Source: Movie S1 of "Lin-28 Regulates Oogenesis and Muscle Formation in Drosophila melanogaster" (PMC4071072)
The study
The authors made deletions in lin-28, whose protein is known to block maturation of the microRNA let-7, by imprecise excision of a P-element. They examined the mutants' locomotion, emergence from the pupal case (eclosion), abdominal muscles and ovaries. The allele used here, lin-28 dF30, lacks 1,007 bp and is regarded by the authors as null.

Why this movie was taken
It belongs to the part on eclosion and muscle. It films a lin-28 dF30 homozygous mutant pharate adult (a fully formed adult still associated with its pupal case) at the time of eclosion. The caption gives n = 10. There is no fluorescent marker; the frames are an ordinary colour view of the whole animal on a pale background, in a single panel. The first frame is a dark gradient with no animal, possibly part of a title or fade. No control animal is mentioned for this movie. Frame interval, total duration and scale are not given, and many frames are duplicates.

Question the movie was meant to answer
How does a lin-28 mutant behave at eclosion, which body parts move if any, and does its position relative to the pupal case change?

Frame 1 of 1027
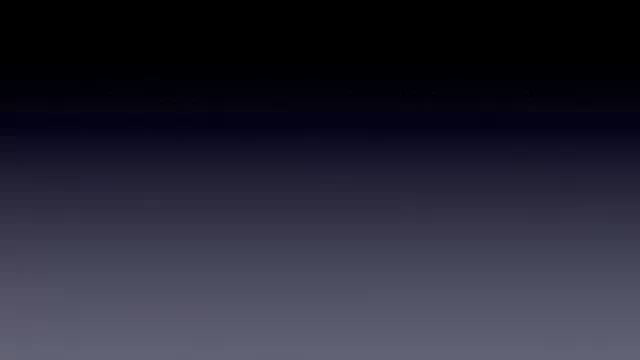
The system is a Drosophila pharate adult, a finished fly still folded inside the pupal case, at the point where it must push itself out. In wild-type flies, falling ecdysteroid levels and the circadian clock gate the release of eclosion hormone and ETH, and a peptide cascade then switches on the eclosion motor programme. The fly inflates the ptilinum, an eversible sac on the head, to pop the operculum. Waves of abdominal contraction then drive haemolymph forward and push the body out, with the legs helping once they are free. Part of this force comes from abdominal muscles, some of them larval fibres that survive metamorphosis and die soon after emergence.

Lin-28 blocks maturation of let-7, a microRNA that in other work times neuromuscular remodelling at metamorphosis, including the loss of those temporary abdominal muscles. A lin-28 dF30 null could therefore release let-7 too early and leave the muscles weak or mistimed, though this is a hypothesis that behaviour alone cannot prove. The movie asks which parts still move and whether that movement displaces the fly from its case.

The animal's state cannot yet be judged: this frame is only a dark gradient, with no fly or case visible, so it gives no baseline for posture or position.

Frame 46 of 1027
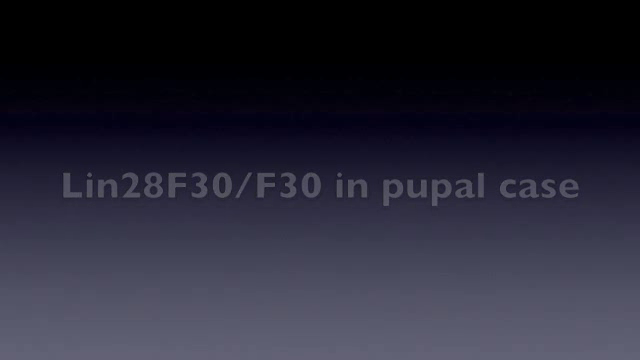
The mutant fly has still not appeared, so nothing about its movement or position can be read yet. A title naming "Lin28F30/F30 in pupal case" comes up and fades. It tells us that the animal to follow carries the deletion on both chromosomes, so if the allele is null as the authors judge, no functional Lin-28 should have been available to restrain let-7 at any stage of this fly's own development, apart from any maternal supply early on.

The title also places the fly in its case, which suggests filming begins before emergence is complete. It does not say whether the operculum is already open, or whether the fly is trying to leave or has already stalled. Those possibilities point to different faults: no attempt would suggest a problem in hormonal or neural triggering, whereas vigorous but fruitless movement would point towards weak force production or a mechanical block.

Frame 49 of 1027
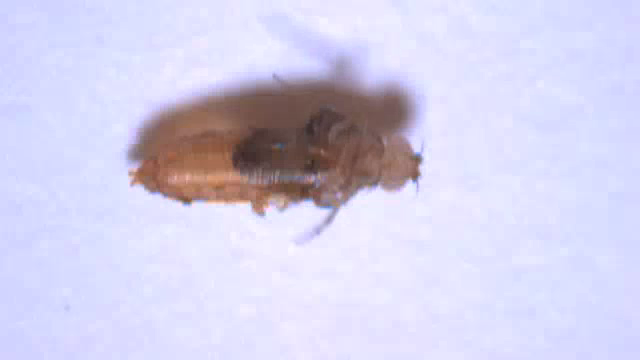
The mutant has completed metamorphosis well enough to form a differentiated adult, but is only partly out of its case. Its head, with antennae or bristles at the tip, and its thorax are exposed, and at least one leg projects free. The abdomen apparently remains in the tan case, whose tapered posterior end still bears the spiracles. The dark, compact lobe beside the thorax and the broader dark patch showing through the case wall behind it are probably the folded wings, still largely enclosed, as expected before the post-eclosion expansion that bursicon triggers in wild-type flies.

The anterior case is open, which settles the earlier question about the operculum, but not how it opened. The fly may have forced it with its ptilinum, or the ragged edge may mean the experimenters removed part of the case. So this posture does not prove that the mutant began eclosion unaided. The animal shows no clear movement across its first two frames, far too brief to call it stalled. The key test is whether abdominal contractions now draw the abdomen out.

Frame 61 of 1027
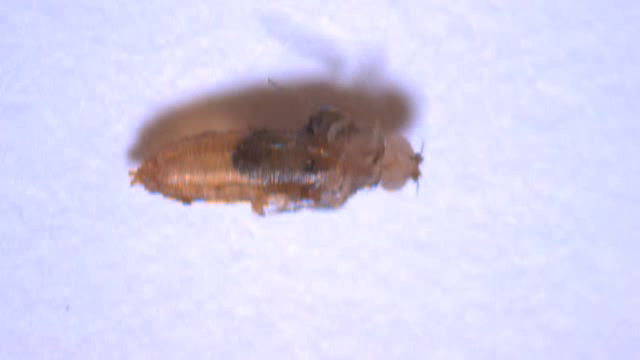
The mutant is alive and can drive its legs. After a still stretch, the leg that projected from the thorax swings in abruptly and comes to lie back along the underside of the body, beside the case opening. A new projection in the animal's shadow between thorax and head suggests that the same or another leg has also been raised toward the viewer.

So thoracic motor neurons can still excite leg muscles, which in flies are built anew during metamorphosis, and complete paralysis is ruled out. Whether this is part of the eclosion programme, a push against the case or undirected flailing cannot be told from one stroke.

The movement produces no progress: the head, thorax and folded wing keep their positions relative to the case, and no abdominal wave is visible. That fits leg function being spared while abdominal thrust is lacking, but the case could hide weak contractions, and the interval may simply fall in a pause.

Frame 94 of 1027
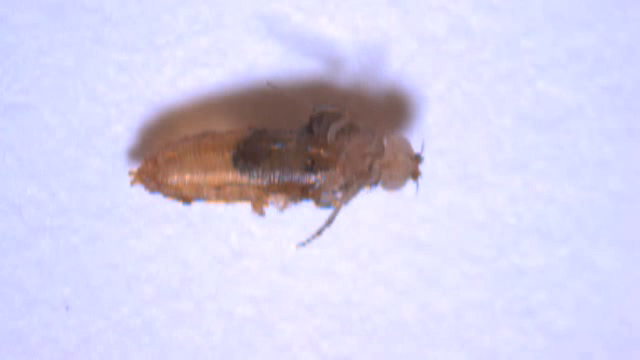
The mutant cycles the leg on its underside rather than making a single stroke, and a second limb moves alongside it. From its place tucked along the underside, the leg swings out fast enough to blur, returns to the tuck, then extends again and is held out obliquely from the thorax, straight along most of its length. Flexor and extensor muscles must therefore both work in this limb, and thoracic motor circuits can reverse the movement repeatedly. Meanwhile an appendage at the thorax-head boundary, probably a foreleg, changes angle several times and tilts over the back of the head, then withdraws as the first leg reaches full extension, and its shadow beside the head fades. This supports the earlier hint of a raised limb. Leg neuromuscular function thus survives without Lin-28 in at least these limbs, although strength and coordination cannot be judged.

The strokes gain nothing: head and thorax keep their distance from the case, whose posterior end does not move either. The extended leg appears to sweep free of the case and probably finds little to push against, so the lack of progress says little about leg force. No wave of abdominal thrust accompanies the strokes, which fits a selective abdominal weakness, but an undelivered motor command or adhesion to the case would look the same.

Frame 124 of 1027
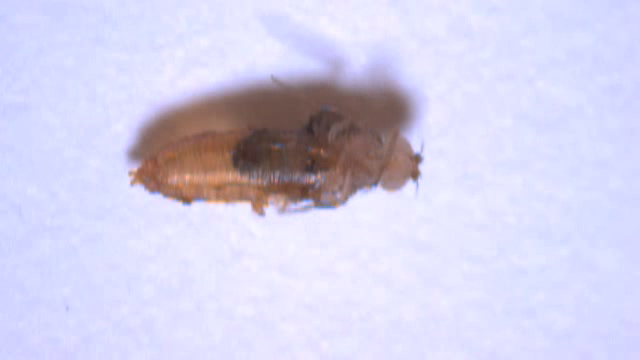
The mutant keeps more than one leg working, so its thoracic motor output is broader than a single limb's reflex. The leg on the underside folds back against the case opening, rests there, swings out again fast enough to blur and is tucked once more. As it completes this cycle, the probable foreleg sweeps across the thorax to the boundary with the head, and its shadow, which had disappeared, returns. A thin tip beyond the opposite side of the body also lengthens and partly shortens, perhaps a third leg.

The foreleg's shadow has now appeared with the first leg both swinging out and tucked, so the two keep no obvious fixed phase; this looks more like struggling than organised pushing, though the sample is small.

Head and thorax still gain no distance from the case. Repeated leg drive without advance makes general inactivity an unlikely cause, but does not separate weak abdominal muscle from a missing abdominal command or adhesion.

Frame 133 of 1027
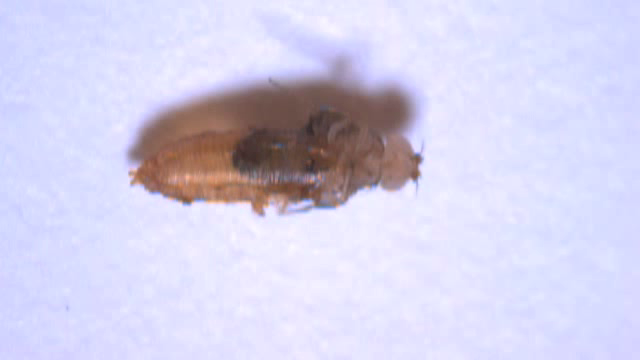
The mutant makes another multi-leg stroke, and it still does not turn leg movement into emergence. The leg on the underside unfolds from its tuck, is held out obliquely for a moment, then folds back against the case opening. As it extends, the second appendage, probably a foreleg, leaves the thorax-head boundary and swings rearward across the thorax, and its shadow beside the head disappears. It appears to lie still further back once the first leg has tucked again.

The two limbs therefore move in overlapping time here, which slightly tempers the earlier impression of struggling without coordination, but one overlap does not show a shared rhythm. Thoracic circuits can evidently drive both limbs and reverse the first leg's movement again.

A rearward sweep could push the body forward only if the leg gripped the case. Head and thorax do not advance, so the stroke probably swings free. The abdomen still shows no visible thrust, leaving weak muscle, absent command and adhesion all open.

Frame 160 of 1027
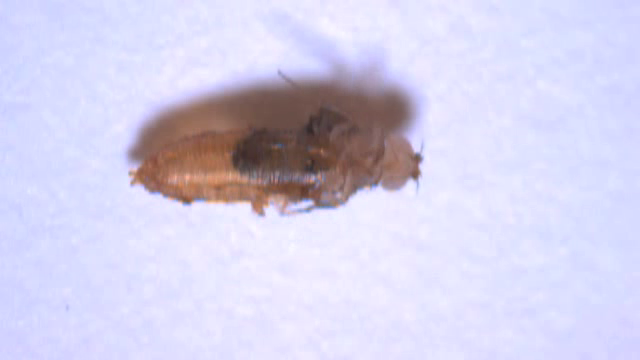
The mutant keeps driving several legs and now shows graded as well as all-or-none limb control, but the effort still does not free the abdomen. The leg on the underside swings from its tuck to full extension, flexes fast enough to blur, pauses partly folded, then swings out once more before closing against the case. Holding that intermediate angle suggests that thoracic motor neurons can set partial muscle activation, although passive joint stiffness could also hold it.

The thin tip beyond the opposite side lengthens with the leg's second outward swing, before the tuck, so these two limbs extend together here rather than in left-right alternation. The tip stays sharp, unlike the diffuse shadow, which strengthens the earlier suggestion of a third leg. As the near leg closes, an appendage reappears near the thorax-head boundary, probably the foreleg coming forward again.

Head and thorax gain no distance from the case, and no abdominal wave is visible. Continued leg activity argues against simple exhaustion so far, leaving the abdominal fault or adhesion unresolved.

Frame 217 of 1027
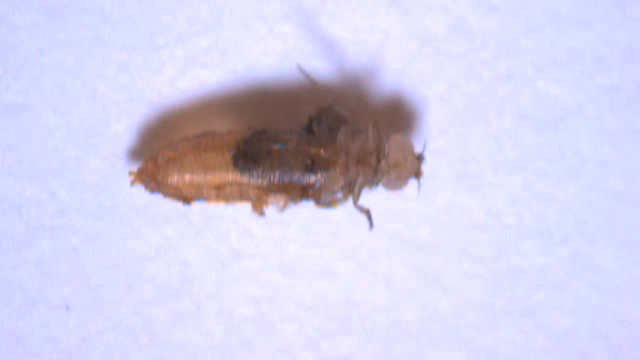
The mutant adds a new movement to its repertoire: after more cycles of swinging out and folding back, the leg on the underside now also reaches forward. It extends obliquely, tucks, is held partly folded twice with another tuck in between, then unfolds downward and swings toward the head, ending with its distal part bent forward. If this is the same leg throughout, its thoracic motor neurons can drive forward reach at the base as well as flexion and extension further out, so its neuromuscular system is grossly functional at several joints. The probable foreleg alternates between the thorax and the back of the head before settling at their boundary.

The thin tip on the opposite side is long while the near leg is fully extended, all but gone during the partial folds, long again while the leg is tucked, and long as it reaches forward. It therefore follows no fixed phase with the near leg.

The head ends slightly further forward, by less than 1% of the visible length of animal plus case, while the part of the body enclosed in the case does not move. That is more likely a small stretch at the neck than emergence. The leg meets no visible support, so its reach gives little thrust. With no abdominal wave visible, muscle weakness, absent command and adhesion remain possible.

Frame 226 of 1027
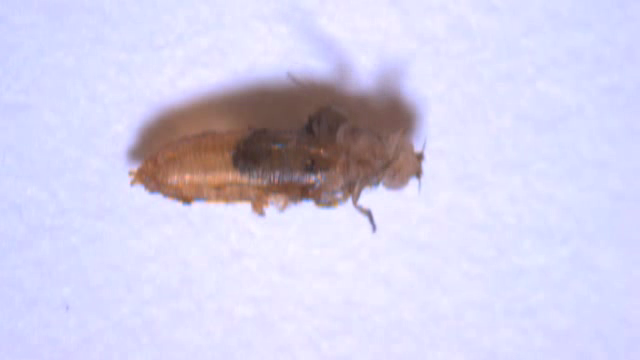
The mutant now moves a probable foreleg while holding its neighbour nearly still, so its thoracic circuits can control individual limbs rather than only driving them together. The leg on the underside keeps its forward, bent posture with only a slight shift at its tip. Meanwhile, the foreleg-like appendage at the thorax-head boundary first leans slightly forward, then swings until it lies obliquely across the head, and a shadow rises beside the head, as expected if the limb is lifted. Steady motor drive or passive joint stiffness could hold the first leg.

The thin tip on the opposite side nearly vanishes before the main sweep, as the foreleg begins to lean, and has partly returned by the time the foreleg lies across the head. A third leg probably moves as well, but it leads the foreleg rather than moving in step with it. The sweep over the head could be a reach for support or a grooming-like stroke, but one pass cannot separate these.

The foreleg finds no visible grip, and neither head nor thorax advances from the case. No abdominal wave is visible either, so the cause of the failed emergence stays open.

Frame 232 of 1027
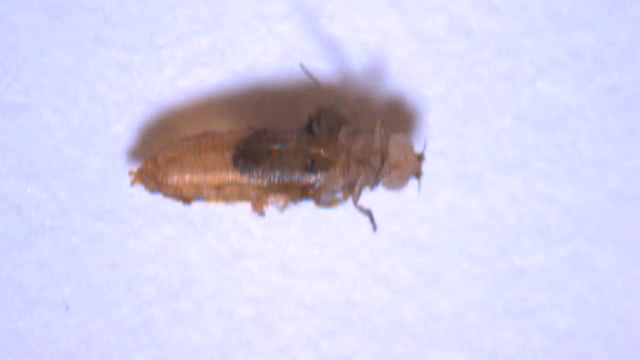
The mutant reverses the foreleg stroke, so this limb, like the one on the underside, is driven in both directions. After briefly lying across the head, the probable foreleg swings back within a few frames to stand crosswise at the thorax-head boundary, uncovering the head, and its shadow beside the head shifts rearward with it. The return could be active retraction or partly elastic recoil.

The thin tip on the opposite side lengthens and moves forward at the same moment. With its earlier shortening as the foreleg began to lean forward, this could reflect coupling between thoracic leg circuits, but one out-and-back cycle is not a rhythm. The underside leg stays bent and still, so neither change is likely to come from the body rolling.

A rearward foreleg stroke could help emergence if it gripped something, yet head and thorax stay put and no abdominal wave is visible. The single pass over the head, without repeated rubbing, gives little support for grooming.

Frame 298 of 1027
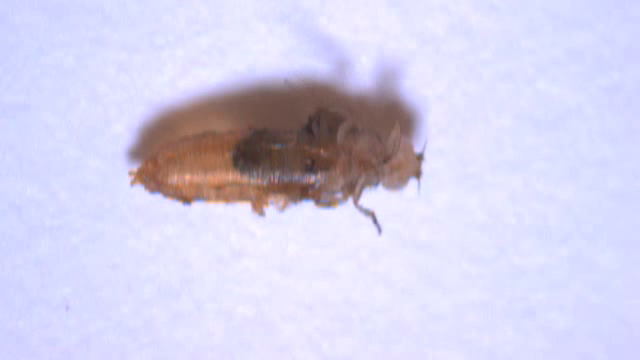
The mutant's thoracic circuits keep generating repeated leg cycles, and the limbs do not run in one fixed order. The underside leg ends its hold with a fast, blurred fold, extends briefly, folds out of sight against the body again, then re-extends in two steps to its forward, bent posture, so the earlier stillness was a pause rather than fatigue. The probable foreleg reaches forward and withdraws early in the interval, then ends with a fresh forward reach over the back of the head as a shadow rises beside it.

The thin tip on the opposite side lengthens and withdraws more than once, probably active movement of a third leg. It is long both when the underside leg is folded and when it is extended, which argues against a fixed link between those two. It shortens with both foreleg reaches, repeating the earlier pairing, but it also vanishes once when the foreleg is back, so any coupling is loose.

Head and thorax still gain nothing from the case, and no abdominal wave is visible. Persistent drive makes exhaustion less likely, but weak abdominal muscle, missing command and adhesion remain unseparated.

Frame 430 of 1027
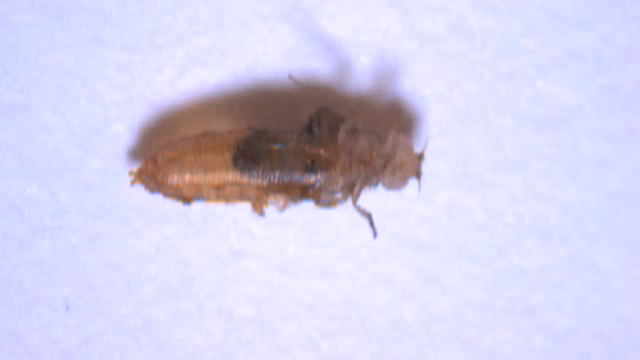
The mutant's leg drive narrows to its foreleg, which now cycles repeatedly, and it still brings no emergence. The probable foreleg reaches over the back of the head and withdraws to the thorax-head boundary at least five times, with a shallower forward tilt in between, and is tipping forward again at the end. Its shadow shifts with it each time. The underside leg keeps its forward, bent posture with only small shifts at its tip, so steady motor drive or joint stiffness probably holds it.

The thin tip on the opposite side lengthens and nearly vanishes many times. It is on average about twice as long with the foreleg back as with it forward, yet it sometimes vanishes with the foreleg back and sometimes stays long with it forward, so the link is real but loose. A pale crescent beside the dark wing lobe shifts together with the tip, as expected if both belong to the same limb, perhaps its base and end, or if that limb tugs on the wing hinge.

The quiet underside leg could reflect a pause or early fatigue in that limb, but the foreleg's persistence argues against exhaustion of the whole fly. Head and thorax keep their distance from the case, and no abdominal wave is visible. The stall now spans many leg cycles, but its cause is no clearer.

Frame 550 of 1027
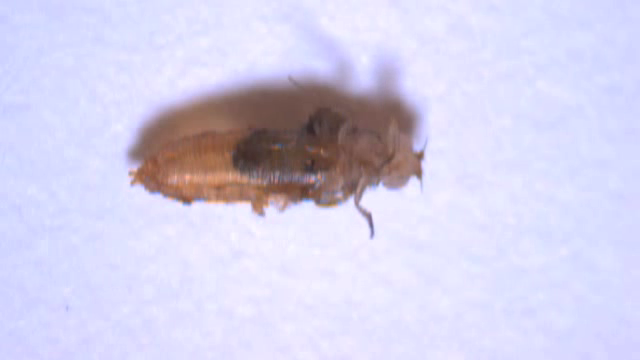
The mutant keeps its foreleg cycling, so thoracic drive persists, but it is now concentrated in fewer limbs and the pauses grow longer. Starting over the back of the head, the probable foreleg swings back to stand at the thorax-head boundary, reaches forward again, tilts back in steps and holds a longer rest, then reaches forward twice more with only a short withdrawal between, its shadow moving with it.

The thin tip on the opposite side is again longer on average when the foreleg is back than when it is forward, but its excursions shrink steadily, and by the last reaches it stays short whatever the foreleg does. The pairing is therefore a tendency rather than a rigid link. Linked thoracic leg circuits could explain it, as could a mechanical tug through the thorax.

The underside leg holds its forward, bent posture, its tip only creeping slightly rearward. Continued cycling in one limb while others fall quiet favours a partial lull over complete exhaustion. Head and thorax gain no distance from the case and no abdominal wave is visible, so the failure to advance remains unexplained.

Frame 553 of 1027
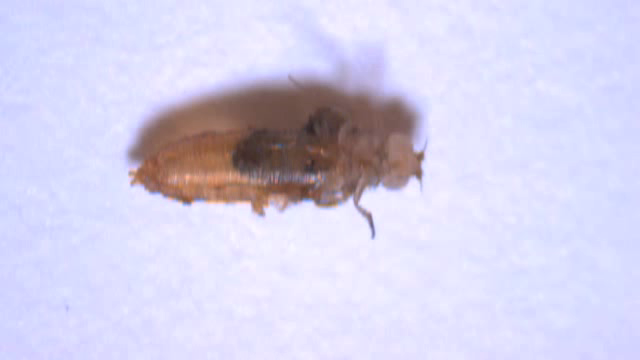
The mutant pulls its probable foreleg back from the head in one fast stroke, so this limb can still make quick movements although the other legs have quietened. Between one frame and the next the leg leaves the back of the head, uncovering it, and its shadow shifts rearward. The limb is then hard to separate from the thorax and shows no further clear movement, though duplicate frames could exaggerate that pause. Active retraction by leg muscles, perhaps aided by elastic recoil, would explain the speed.

The thin tip on the opposite side barely changes during this withdrawal, whereas it often lengthened in earlier cycles. That argues against a simple tug through the thorax and shows that the foreleg can move without the other limb. The bent underside leg also stays put, so the foreleg moves largely alone.

Head and thorax gain no distance from the case, and no abdominal wave is visible. One brief stroke adds nothing about the cause of the stall.

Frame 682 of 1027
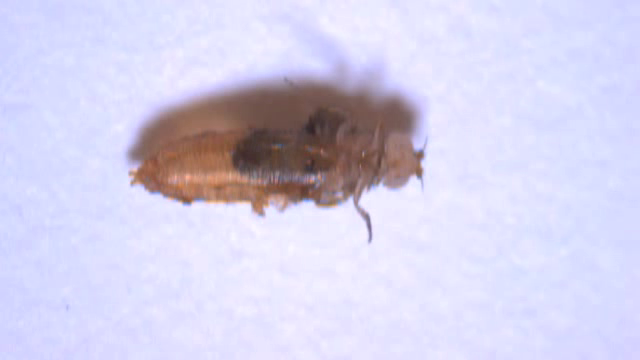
The mutant makes one last clear foreleg reach and then settles into a near-static posture, its thoracic drive reduced to small limb adjustments. The probable foreleg lifts from the thorax, lies over the back of the head and is held there for a dozen or so frames, then withdraws to stand crosswise at the thorax-head boundary and stays there for the rest of the interval. The underside leg straightens slightly, its tip shifting rearward, while its base stays in place. Low tonic motor drive or passive joint stiffness could hold both limbs.

The thin tip on the opposite side stays short through the reach and the withdrawal and shortens only a little more afterwards, further evidence that the foreleg can move without it.

This is the fullest lull since leg movement began, so fatigue becomes more plausible, although the underside leg resumed cycling after an earlier hold. Head and thorax keep their distance from the case, and no abdominal wave fills the pause. Because the legs are resting too, this silence says little about whether the abdomen could contract during a bout of effort; weak muscle, absent command and adhesion remain possible.

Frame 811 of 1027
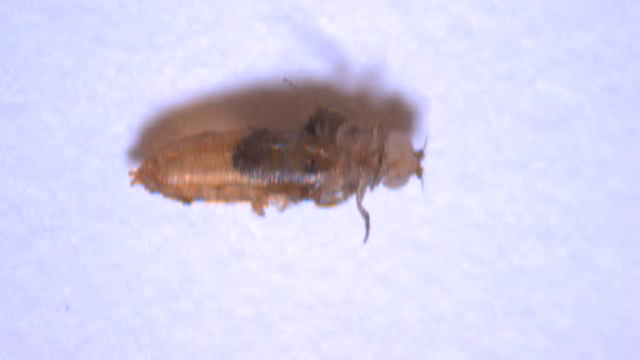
The mutant stays in its lull, and its thoracic motor output is now close to nil. The underside leg makes no stroke, and its tip only creeps slightly rearward over the whole interval while the base stays put. The probable foreleg remains crosswise at the thorax-head boundary, and the thin tip on the opposite side hardly changes.

So slow a drift looks more like a limb settling as muscle tone falls than like a driven step. In other insects, passive muscle and joint forces can set the resting angle of small legs, so the bent posture need not mean ongoing motor drive, although weak tonic firing could produce the same creep.

The longer quiet makes fatigue more plausible, but a rest between bouts remains possible. Head, thorax and folded wing keep their distance from the case and no abdominal wave is visible, so the stall persists with its cause unresolved.

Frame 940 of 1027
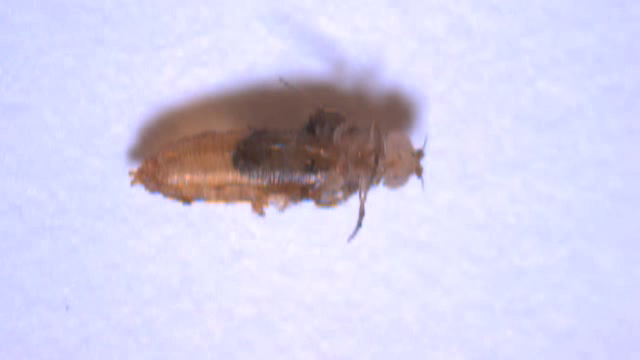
The mutant's lull is not complete: its underside leg slowly changes posture, then holds still again. Over roughly the first half of the interval the distal part swings rearward, reversing the leg's forward bend, while the part nearest the body shifts slightly forward. The leg then keeps its new shape to the end.

Opposite shifts in two parts of one limb point to bending at a joint rather than the body rolling, and the arrest at a new angle suggests low-level, probably slow motor neuron drive to the leg muscles. That makes my earlier reading of the creep as falling muscle tone less secure, although passive relaxation toward a different resting angle could look similar.

The probable foreleg stays crosswise at the thorax-head boundary, so activity is confined mainly to one limb. Head, thorax and folded wing gain no distance from the case and no abdominal wave is visible. The mutant probably retains leg control, but this free-hanging adjustment offers no thrust and leaves the cause of the stall unresolved.

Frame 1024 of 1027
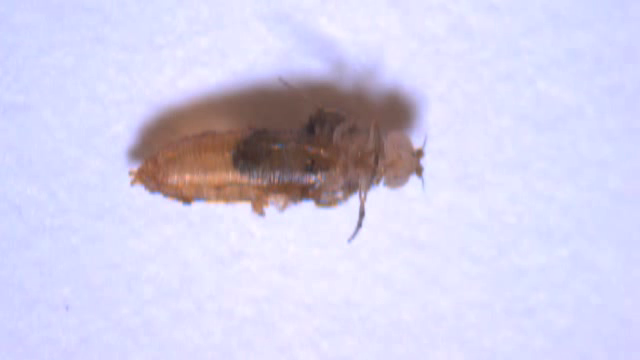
The mutant ends the movie still trapped, and is quiet but not inert. After a long hold, both visible legs and the exposed thorax give one brief twitch a little before the end: the underside leg and the foreleg shift slightly rearward together and the head tips a little, all hold for about ten frames, then snap back to their former posture. A shift shared by several parts suggests a short burst in thoracic muscle rather than separate leg strokes, although a small pull from the hidden abdomen could also rock the thorax. Its speed shows that fast motor output survives the lull, so the stillness is not simply decline. The case itself does not move, and head and thorax return without gaining distance from it.

Over the whole movie, this null fly drives several legs repeatedly but its abdomen never visibly thrusts and its body never advances. That contrast fits the hypothesis that losing Lin-28 impairs abdominal muscle, perhaps through premature let-7, while leaving at least these legs able to move. The legs need not be normal: a companion film follows the same animal after it was freed with forceps, and its authors report that it walks slowly, using three legs and dragging the other three. Without a control or a view inside the case, missing motor command, hidden weak contractions and adhesion remain possible.

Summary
In wild-type flies, ETH and eclosion hormone trigger the eclosion motor programme. The ptilinum opens the case, and rhythmic abdominal contractions push the body out. Lin-28 restrains let-7, which helps time neuromuscular remodelling, so its loss might disturb this muscle machinery. Lin-28 can also act without let-7, as in the fly testis (PMC6382437).

No time scale is given, so times are frame numbers. By frame 49 the mutant's head and thorax are exposed, while its abdomen apparently remains in the opened case. From about frame 57 to 277 its underside leg repeatedly swings out, folds and finally reaches forward. A probable foreleg moves from the start and reaches over the head again and again until about 573, including at least five reaches between 298 and 430. Thoracic motor circuits and some leg muscles therefore work. After about 587 the fly is nearly still, apart from a slow leg bend, mostly at 853–873, and one brief twitch of legs and thorax at 1003–1013. It ends still trapped.

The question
The movie answers partly. This lin-28 mutant moves at least two legs and probably a third. No abdominal thrust is visible. Its position relative to the case does not change appreciably: the dark patch seen through the case, probably a folded wing, stays fixed, and the head moves forward by less than 1% of the visible length at about 191–217, probably at the neck. The animal therefore fails to emerge during filming.

The cause is not shown. Weak abdominal muscle fits, but so do hidden contractions, adhesion and a faulty motor command. Flies lacking brain eclosion hormone also emerge only partly, with sporadic abdominal contractions instead of rhythmic peristalsis (PMC7225733). The companion movie shows the same animal after removal with forceps; it is alive and walks, but its authors report slow movement with three of six legs dragged. The defect is therefore probably not adhesion alone, and not confined to the abdomen, unless the forceps caused harm. The movie does not show how the case was opened, includes no control, and shows one of the ten animals.

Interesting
1. The wings stay folded here, and are still folded along the abdomen throughout the companion movie of the freed animal. Confinement alone may therefore not explain the lack of expansion, but the time since release is unknown and may have been too short for bursicon-driven expansion. Confidence is low. Freed mutants and controls could be followed for hours, with wing expansion and haemolymph bursicon scored.

2. The thin tip on the far side, probably a third leg, is on average about twice as long with the foreleg back as with it forward (298–430), but the link has many exceptions and fades by about 550. This could be loose coupling between thoracic leg circuits, or a mechanical tug. Confidence is moderate for the tendency, low for its cause. Two-angle filming with limb tracking in mutants and controls would test it.

3. Activity fades limb by limb: the underside leg stops cycling by about 277, the far tip shrinks after 450, and the foreleg stops after about 587. The late twitch shows that fast output survives. This could be a rest between bouts or fatigue. Confidence is high for the decline but low for its cause. Longer filming, a touch stimulus and leg muscle recordings would help separate these. Imaging abdominal muscle calcium through a cleared case would show whether the abdomen is silent, weak or contracting without rhythm.

